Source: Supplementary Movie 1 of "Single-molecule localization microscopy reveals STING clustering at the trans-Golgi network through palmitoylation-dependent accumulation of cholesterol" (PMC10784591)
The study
The authors use single-molecule and confocal imaging in mouse embryonic fibroblasts to study how STING, a membrane protein of the innate immune response to cytosolic DNA, works with the kinase TBK1, and what membrane lipids do in this.

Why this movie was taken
It examines membrane lipid order alongside TBK1. TBK1-knockout fibroblasts carrying TBK1-Halo were given the dye di-4-ANEPPDHQ and a far-red Halo ligand for 30 min, then the STING agonist DMXAA (25 µg/ml). Live confocal images, every 5 min for 120 min. The dye's two emission bands give a generalized polarization (GP) value per pixel, colour scale -1 to 1; higher means more ordered, tightly packed membrane. TBK1-Halo is cyan, scale 0 to 255. Left box: time lapse of GP, TBK1-Halo and overlay, with the white-boxed area enlarged below. Right box: stills at 60, 90 and 120 min, shown as GP or overlay, with small crops of GP in TBK1-positive regions. Far right: a fixed plot of GP values. The clock is in minutes.

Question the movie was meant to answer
Where is TBK1 over time after stimulation, and how ordered are the membranes there compared with the rest of the cytoplasm?

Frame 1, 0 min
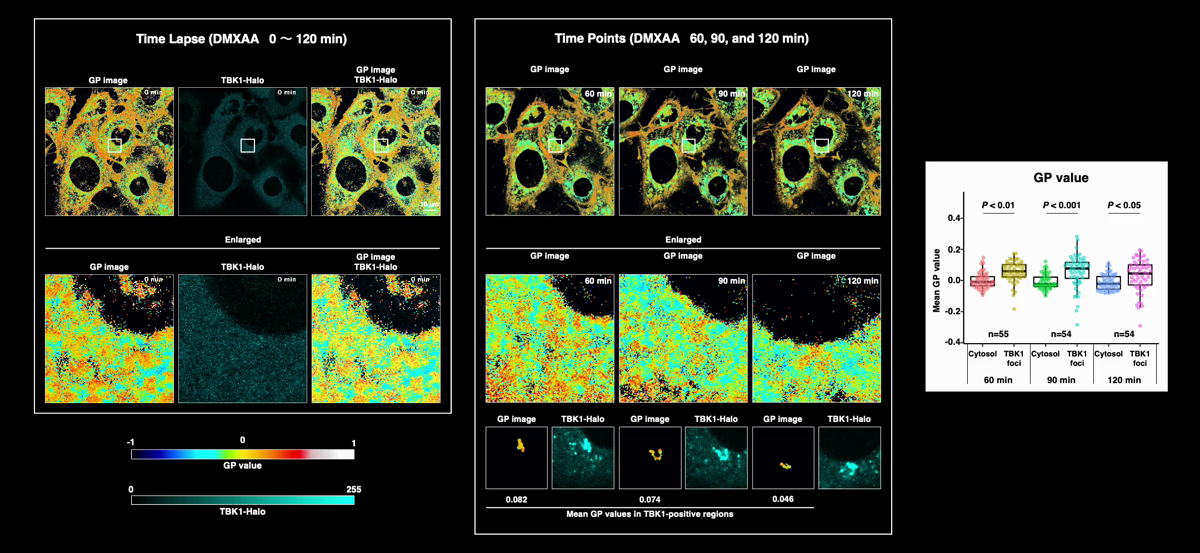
These are mouse embryonic fibroblasts whose only TBK1 is the Halo-tagged kinase returned to knockout cells. From other work, resting STING sits in the endoplasmic reticulum; DMXAA, which binds mouse STING directly and so bypasses cGAS and DNA, sends it through the Golgi to the trans-Golgi network. There STING is palmitoylated and clusters, and TBK1 docks on its cytosolic tail and phosphorylates STING and IRF3, switching on interferon genes. Because trans-Golgi membranes are richer in cholesterol and sphingomyelin than the ER, the experiment asks whether TBK1 gathers on unusually ordered membrane.

At 0 min the pathway looks unengaged. TBK1 is spread evenly and dimly through the cytoplasm and largely excluded from nuclei, with no clear foci even in the enlarged perinuclear area, as expected of a mostly soluble kinase lacking a clustered membrane partner. STING itself is not labelled. The dye reports all cell membranes: GP is higher along cell borders and thin processes, probably because plasma membrane is tightly packed, and lower around nuclei, where ER is abundant. Near the boxed nucleus, GP is a patchy mosaic around zero that TBK1 does not follow. Scattered GP pixels inside the nucleus may be membrane folds or low-signal noise.

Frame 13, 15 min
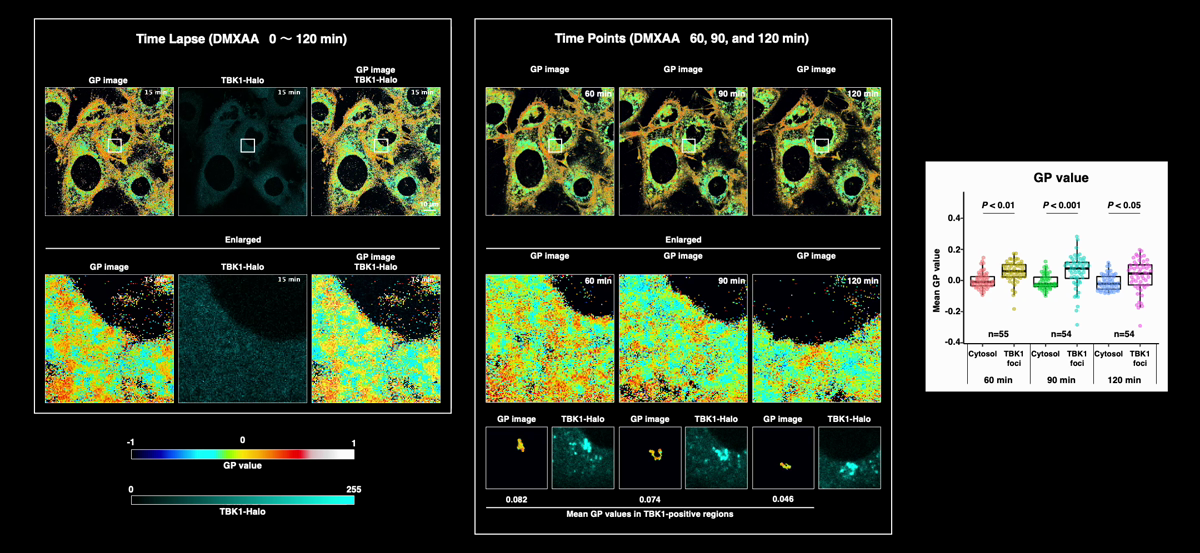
TBK1 has not yet been recruited to any visible membrane site 15 min after DMXAA. The kinase remains dim and even through the cytoplasm and sparse in nuclei, and the perinuclear area shows no lasting foci. This delay fits the pathway's route: DMXAA can bind STING within minutes, but in other work STING must leave the ER in COPII vesicles and cross the Golgi before it clusters enough to hold much TBK1. STING is probably in transit now, though without a STING label the movie cannot show this, and small or brief TBK1 contacts would be lost in the soluble pool.

Membrane order around the nucleus also shows no directed change: the patches of higher and lower GP rearrange between time points, as moving organelles and pixel noise would produce, and TBK1 follows none of them. The cluster of GP pixels inside the boxed nucleus thins into scattered points, so it was probably a nuclear-envelope fold leaving the focal plane, although weak-signal noise remains possible.

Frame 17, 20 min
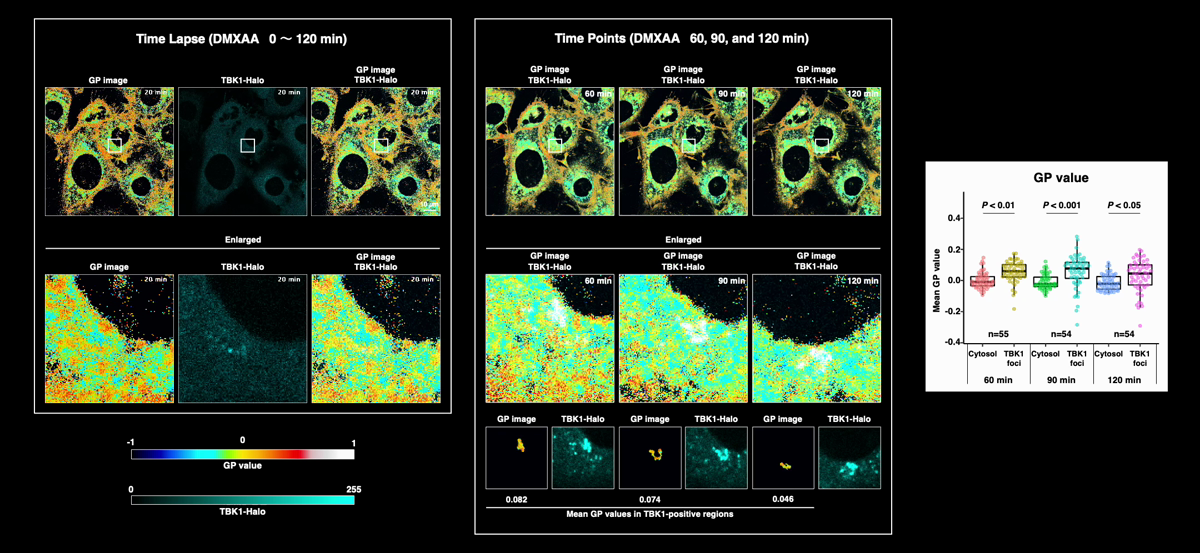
TBK1 is starting to gather at discrete sites beside the nucleus: a few small, faint puncta now stand out in the enlarged cytoplasm, a short way from the nuclear edge, where 5 min earlier the kinase was even. Most TBK1 remains diffuse, so only a small fraction has been captured. The timing and place fit the first activated STING reaching the Golgi region and clustering enough for several TBK1 molecules to dock together, which would hold them longer than single contacts. That is inference, since neither STING nor the Golgi is labelled, and brief TBK1 assemblies on other carriers are possible until the puncta persist or grow.

Membrane order shows no matching change: GP around the puncta is still a mosaic, with no distinct ordered patch under them. The white perinuclear patches in the 60, 90 and 120 min stills are TBK1 now overlaid on GP, not extreme membrane order; they show later, larger accumulations.

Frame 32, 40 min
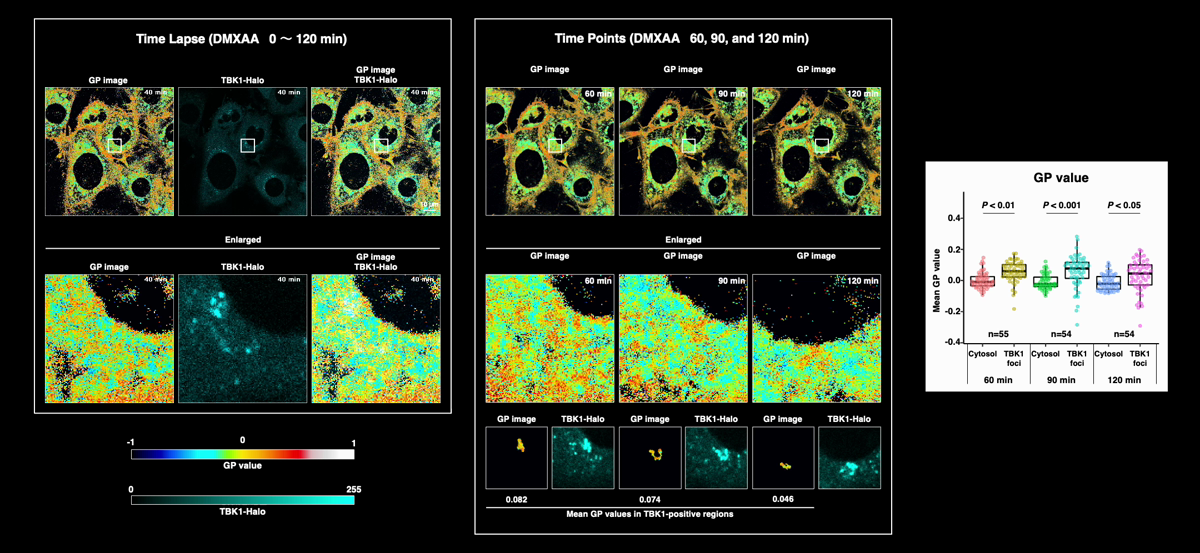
TBK1 is now building up on a perinuclear compartment instead of making only scattered contacts. The few puncta of 20 min become a broken arc beside the nucleus by 30 min and brighten by 35 min; by 40 min the brightest foci form a tight group near the nuclear edge, with a fainter trail curving away. Foci also appear around other nuclei, so several cells are responding. This persistence and ribbon-like layout strengthen the Golgi/trans-Golgi reading, though no Golgi marker confirms it; in similar fibroblasts, DMXAA-induced TBK1 puncta lie on the trans-Golgi network rather than the cis-Golgi (PMC10511044). Clustered STING probably offers many neighbouring docking tails, favouring rebinding and TBK1 trans-autophosphorylation. The regrouping could reflect fresh recruitment, merging carriers or Golgi movement; 5-min sampling cannot separate these. Much TBK1 stays diffuse.

GP shows no clear ordered island under the foci: membrane there is not reliably different from equally sized areas elsewhere in the same cytoplasm. The foci are still small and GP is noisy from pixel to pixel, so a modest local difference could be present and missed.

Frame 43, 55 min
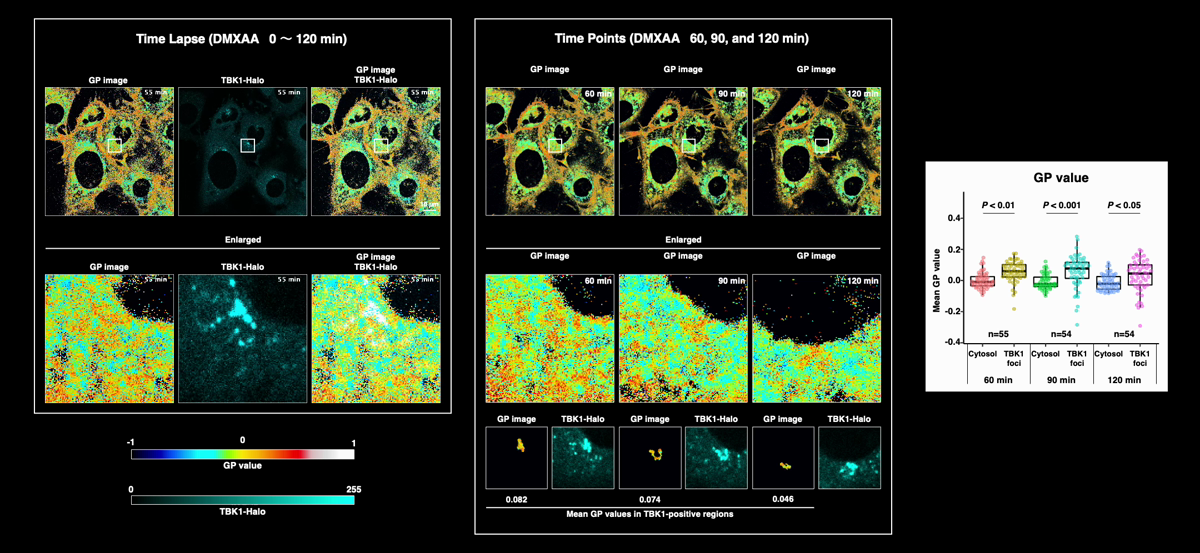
TBK1 is now concentrating into one dominant perinuclear assembly in the enlarged area. At 45 min the arc held more and brighter separate foci; by 50 min most of the signal sat in a single compact mass with fewer satellites, and at 55 min that mass is elongated and branched along the nuclear edge, with small foci around it. Because the mass spreads again rather than just swelling, TBK1 is probably decorating a flexible membrane compartment, such as trans-Golgi elements drawing together, while more kinase docks on clustered STING. Part of the change could be the compartment turning or moving through the focal plane, since the nuclear edge shifts too. The satellites could be carriers arriving or leaving, or Golgi fragments. Other cells respond in their own patterns: the small neighbour has gathered a conspicuous juxtanuclear cluster of its own, while the large neighbour carries a cap of separate foci along its nucleus.

Diffuse TBK1 persists, so the soluble pool is not exhausted. Membrane order now begins to match TBK1: at 50 min a patch of higher GP lies under the compact mass, roughly 0.2 above the cytoplasm immediately around it by the colour scale, and at 55 min a weaker patch lies under the branched mass. Noise blurs its outline and two time points could still be chance, but this fits a modestly ordered membrane under TBK1.

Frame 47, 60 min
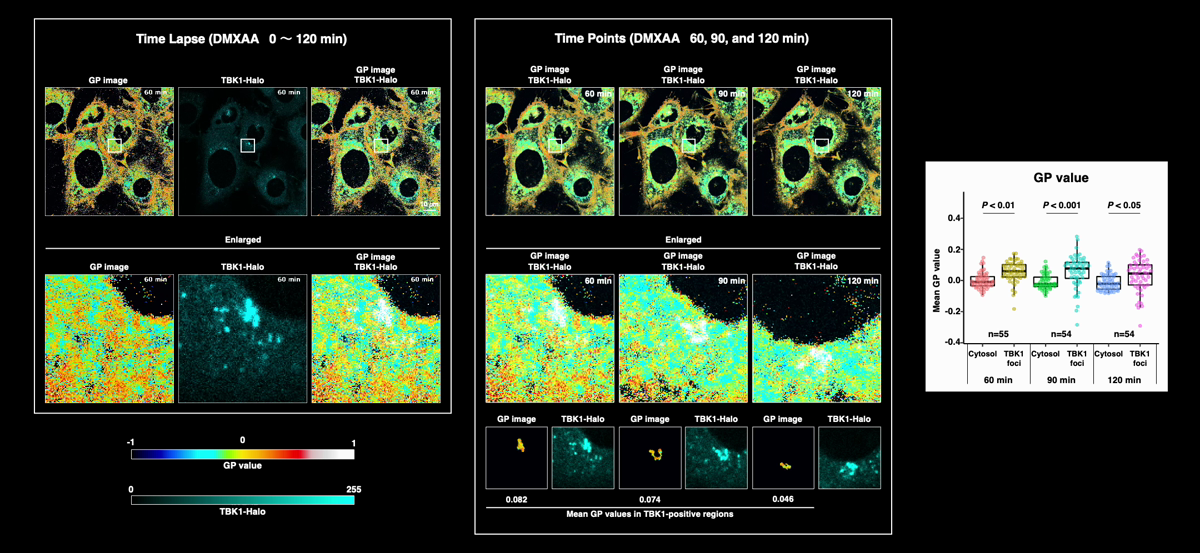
TBK1 is holding on the same perinuclear compartment an hour after DMXAA. The branched strand of 55 min is now a shorter, thicker mass by the nuclear edge, with several distinct round foci trailing into the cytoplasm. Such remodelling within 5 min fits TBK1 marking mobile membrane, probably trans-Golgi elements and nearby carriers, but the foci could be arriving, budding off or entering focus. Diffuse TBK1 remains.

This time point also has a direct order measurement: membrane within this mass averages GP 0.082, and across 55 measurements TBK1 foci centre near 0.06 against about zero or slightly below in cytosol (P < 0.01). That gap is smaller than the pixel-to-pixel scatter, so the patch is hard to see pixel by pixel, but averaging over the mass brings it out, about 0.1 above the cytoplasm right around it. Patches nearly as high lie elsewhere in this cytoplasm, so the pooled measurements carry more weight than this one image. TBK1 therefore sits on modestly more ordered membrane, still less ordered than the cell borders. Whether STING clustering creates that order or arrives at trans-Golgi membrane already rich in cholesterol and sphingomyelin is not resolved here.

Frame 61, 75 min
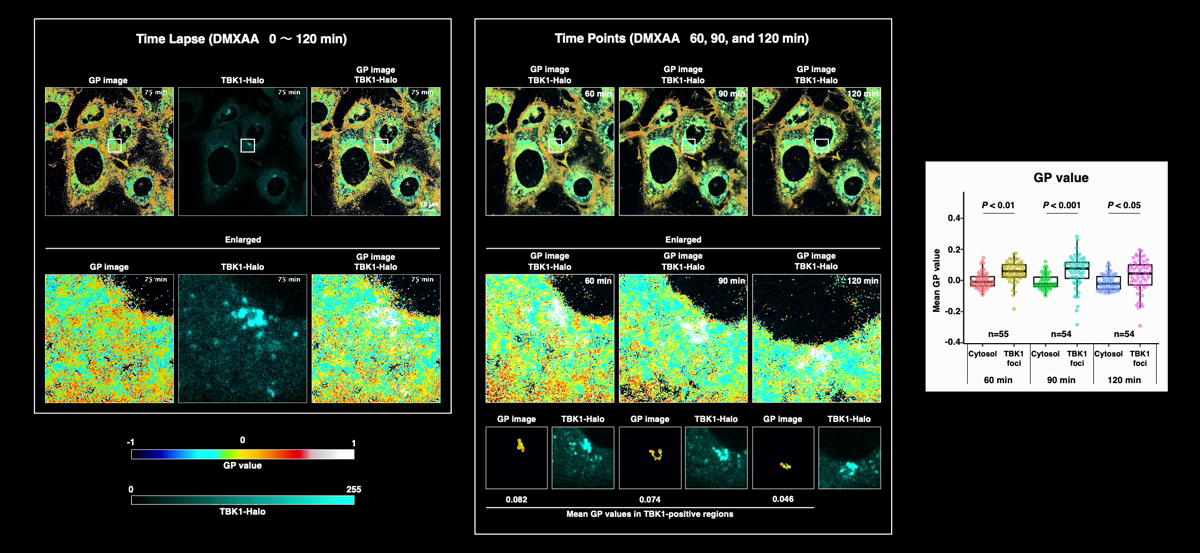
TBK1 recruitment looks closer to a plateau than to continued growth: the kinase stays on one juxtanuclear compartment that keeps changing shape without clearly gaining signal, although the brightest TBK1 is at the display ceiling and could hide a modest rise. The mass draws into a branched cluster with fewer satellites at 65 min, is rounder at 70 min, and by 75 min opens into a chain of foci around a dimmer centre, with small foci scattered farther into the cytoplasm. A steady population could still be exchanging with the diffuse pool, as TBK1 unbinds and redocks on clustered STING. The dim centre suggests TBK1 lines the rim of a curved or ring-like membrane, perhaps a Golgi element seen end-on, but neighbouring puncta could look the same. The outlying foci may be post-Golgi carriers; their direction cannot be followed here. A second, fainter TBK1 group lies in the notch on the opposite side of the same nucleus, so the cell is not loading a single site only.

A patch of higher GP stays under the main mass at all three times, roughly 0.1 to 0.15 above the cytoplasm around it. It moves with the mass rather than marking a fixed spot, which makes a real local difference in membrane order more likely than chance.

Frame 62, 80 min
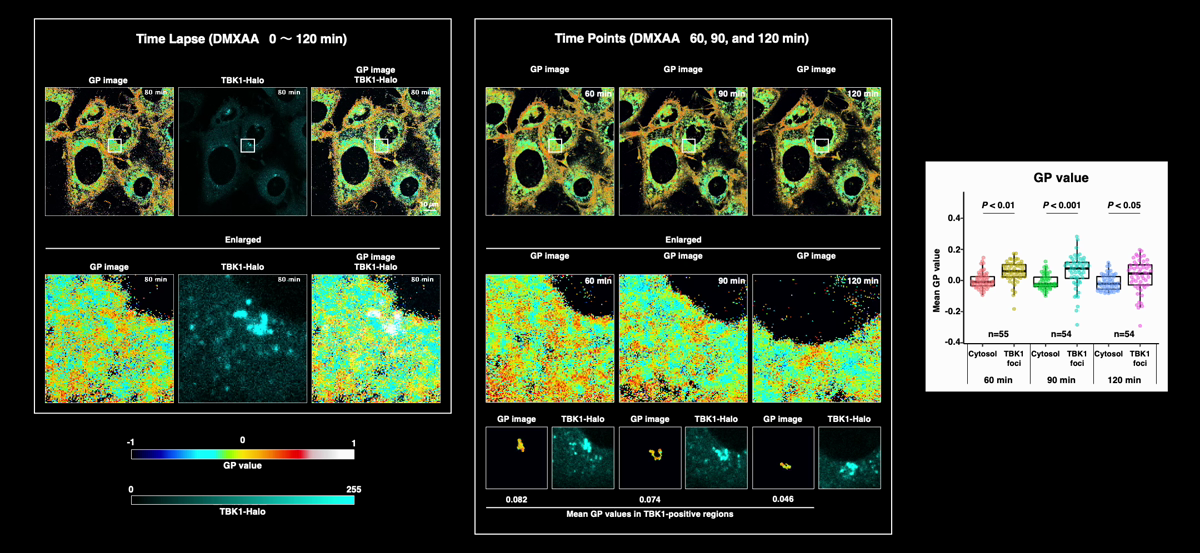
TBK1 stays on the same juxtanuclear compartment, which keeps changing shape without clearly gaining or losing kinase. The chain of foci at 75 min has drawn into fewer, thicker lobes: a smaller one and a heavier, curved one against the nuclear edge, joined or nearly touching. The outline around the dim centre has opened on one side, so TBK1 no longer encloses it. Fusion, clustering or tilting of Golgi elements could all produce this within 5 min, and neighbouring elements that come together and part would look the same.

Small satellite foci and diffuse TBK1 both remain, so there is no sign yet that the platform is being dismantled. In other work on fibroblasts given DMXAA, STING begins to reach recycling endosomes by about 60 min and acidic compartments by about 3 h (PMC10014584). Some satellites could therefore be on their way to endosomes, but loss of TBK1's docking sites is not evident here.

The patch of somewhat higher GP persists under the lobes, about 0.1 above the cytoplasm around them, so the regrouping does not separate TBK1 from it.

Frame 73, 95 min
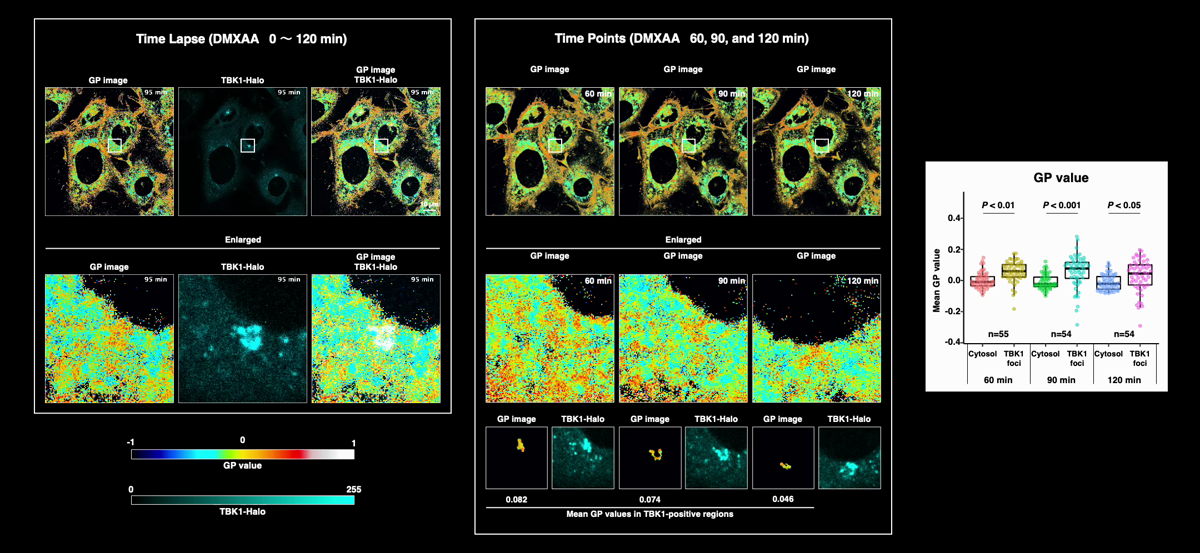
TBK1 is being held on one compact juxtanuclear compartment, and by 95 min fewer foci lie scattered in the cytoplasm than at 80 min. The two lobes first line up as a band along the nuclear edge at 85 min, curl into a hook at 90 min, then close by 95 min into a ring of foci, roughly 2 µm across, around a dimmer centre. TBK1 may outline bent or ring-like Golgi elements, or a group of separate elements may be gathering around a common point. The missing satellites may have joined the cluster, left focus or lost their TBK1. Bright juxtanuclear foci persist in neighbouring cells, and the second TBK1 group on the opposite side of this nucleus is brighter than at 75 min, so the platform is still not being dismantled.

The 90 min measurement puts this hook at GP 0.074; across 54 measurements, foci centre near 0.08 against slightly below zero in cytosol (P < 0.001). In these frames the ordered patch is easier to make out: at 85, 90 and 95 min it lies under the TBK1 mass, about 0.2 above the cytoplasm right around it. TBK1 therefore remains on modestly more ordered membrane while the compartment reshapes. The pooled gap looks slightly wider than at 60 min, but the foci vary more and no test compares the two times.

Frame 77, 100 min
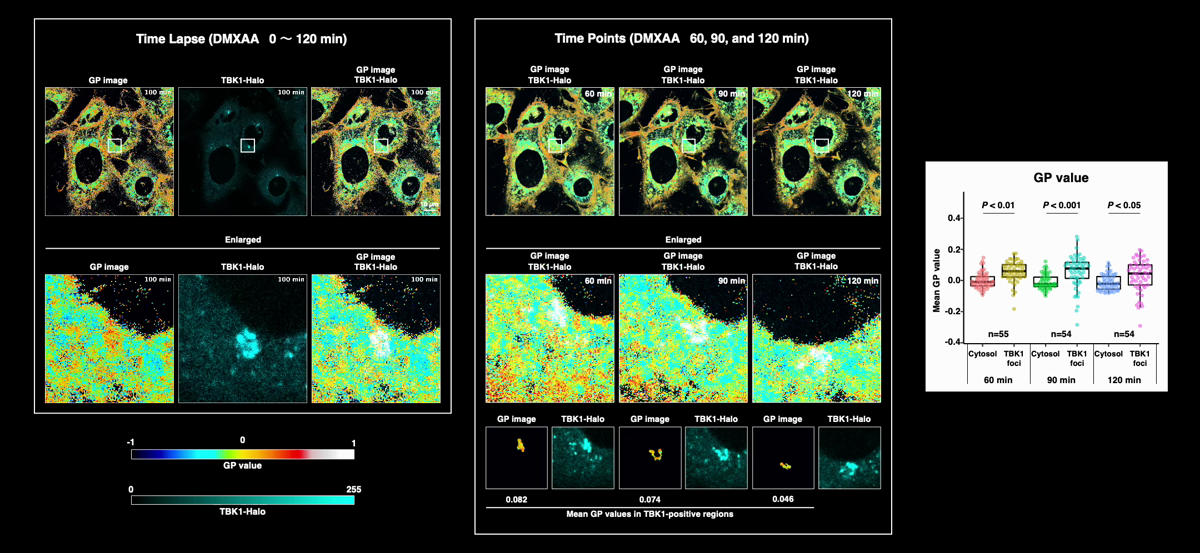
TBK1 remains held on the same juxtanuclear compartment at 100 min, now packed into a compact, lumpy oval instead of the looser cluster of 95 min. The lumps still surround a small dimmer centre, so the ring-like form has lasted since the hook of 90 min rather than vanishing between time points. The individual lumps resolve, which suggests closely packed membrane elements, probably trans-Golgi pieces and nearby vesicles gathered around a common point, rather than one smooth fused body. A few small foci sit farther along the nuclear edge and deeper in the cytoplasm. They could be post-Golgi carriers, but single time points give no direction. With diffuse TBK1 also still present, neither depletion of the soluble pool nor loss of STING docking sites is evident.

GP beneath the mass again forms a patch of higher values, which matches the oval closely and reads roughly 0.17 above the cytoplasm around it. Smaller patches of similar GP lie where TBK1 is absent, so order alone does not mark this compartment. Even so, the match with TBK1 in shape and position agrees with the modest order measured at foci.

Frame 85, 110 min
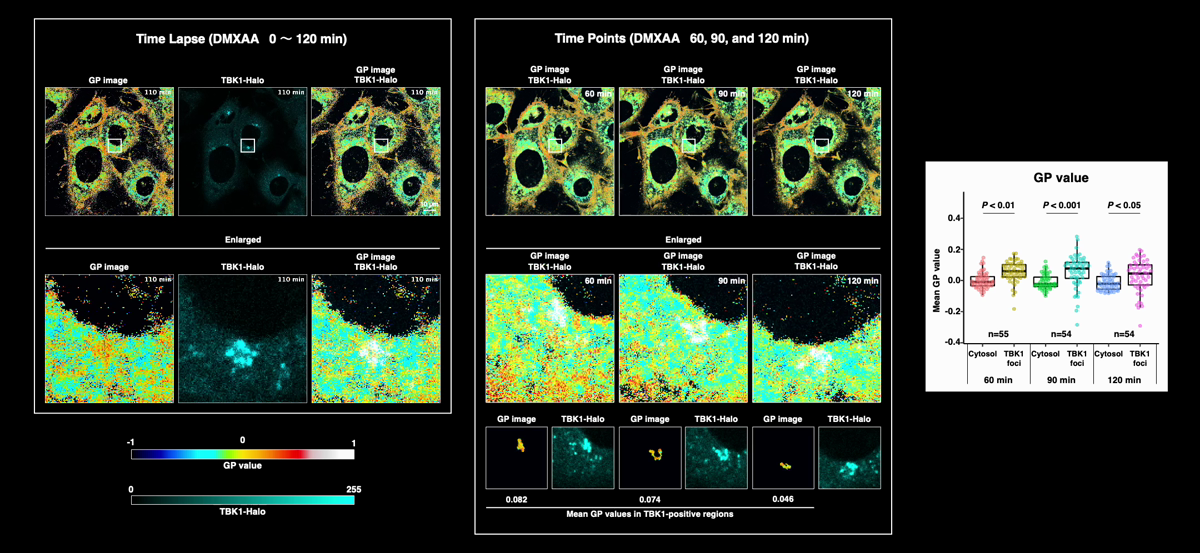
TBK1 stays on the juxtanuclear compartment, and a patch of modestly more ordered membrane keeps travelling with it. The compact oval of 100 min loosens into an arc of rounded lobes at 105 min, then regroups by 110 min into a knobbly cluster as the nuclear edge shifts; at both times the lobes still surround a dimmer centre. The patch of higher GP overlaps the cluster throughout and shifts with it, about 0.15 to 0.2 above the cytoplasm around it, although a few smaller patches still lack TBK1. Far-red Halo signal leaking into the dye's longer-wavelength band would lower GP, so leakage is an unlikely cause.

TBK1 on the opposite side of the same nucleus is now plainly brighter than an hour after DMXAA, while the nucleus has lost its notch and become rounder. Fresh recruitment there is possible, but so is a Golgi element turning into the focal plane as the nucleus reshapes.

Small TBK1 foci beside the main cluster increase at 105 min and form a short chain at 110 min. They may be trans-Golgi fragments or STING carriers, but their direction is unresolved. With the main cluster still bright, TBK1's docking platform shows no clear dismantling.

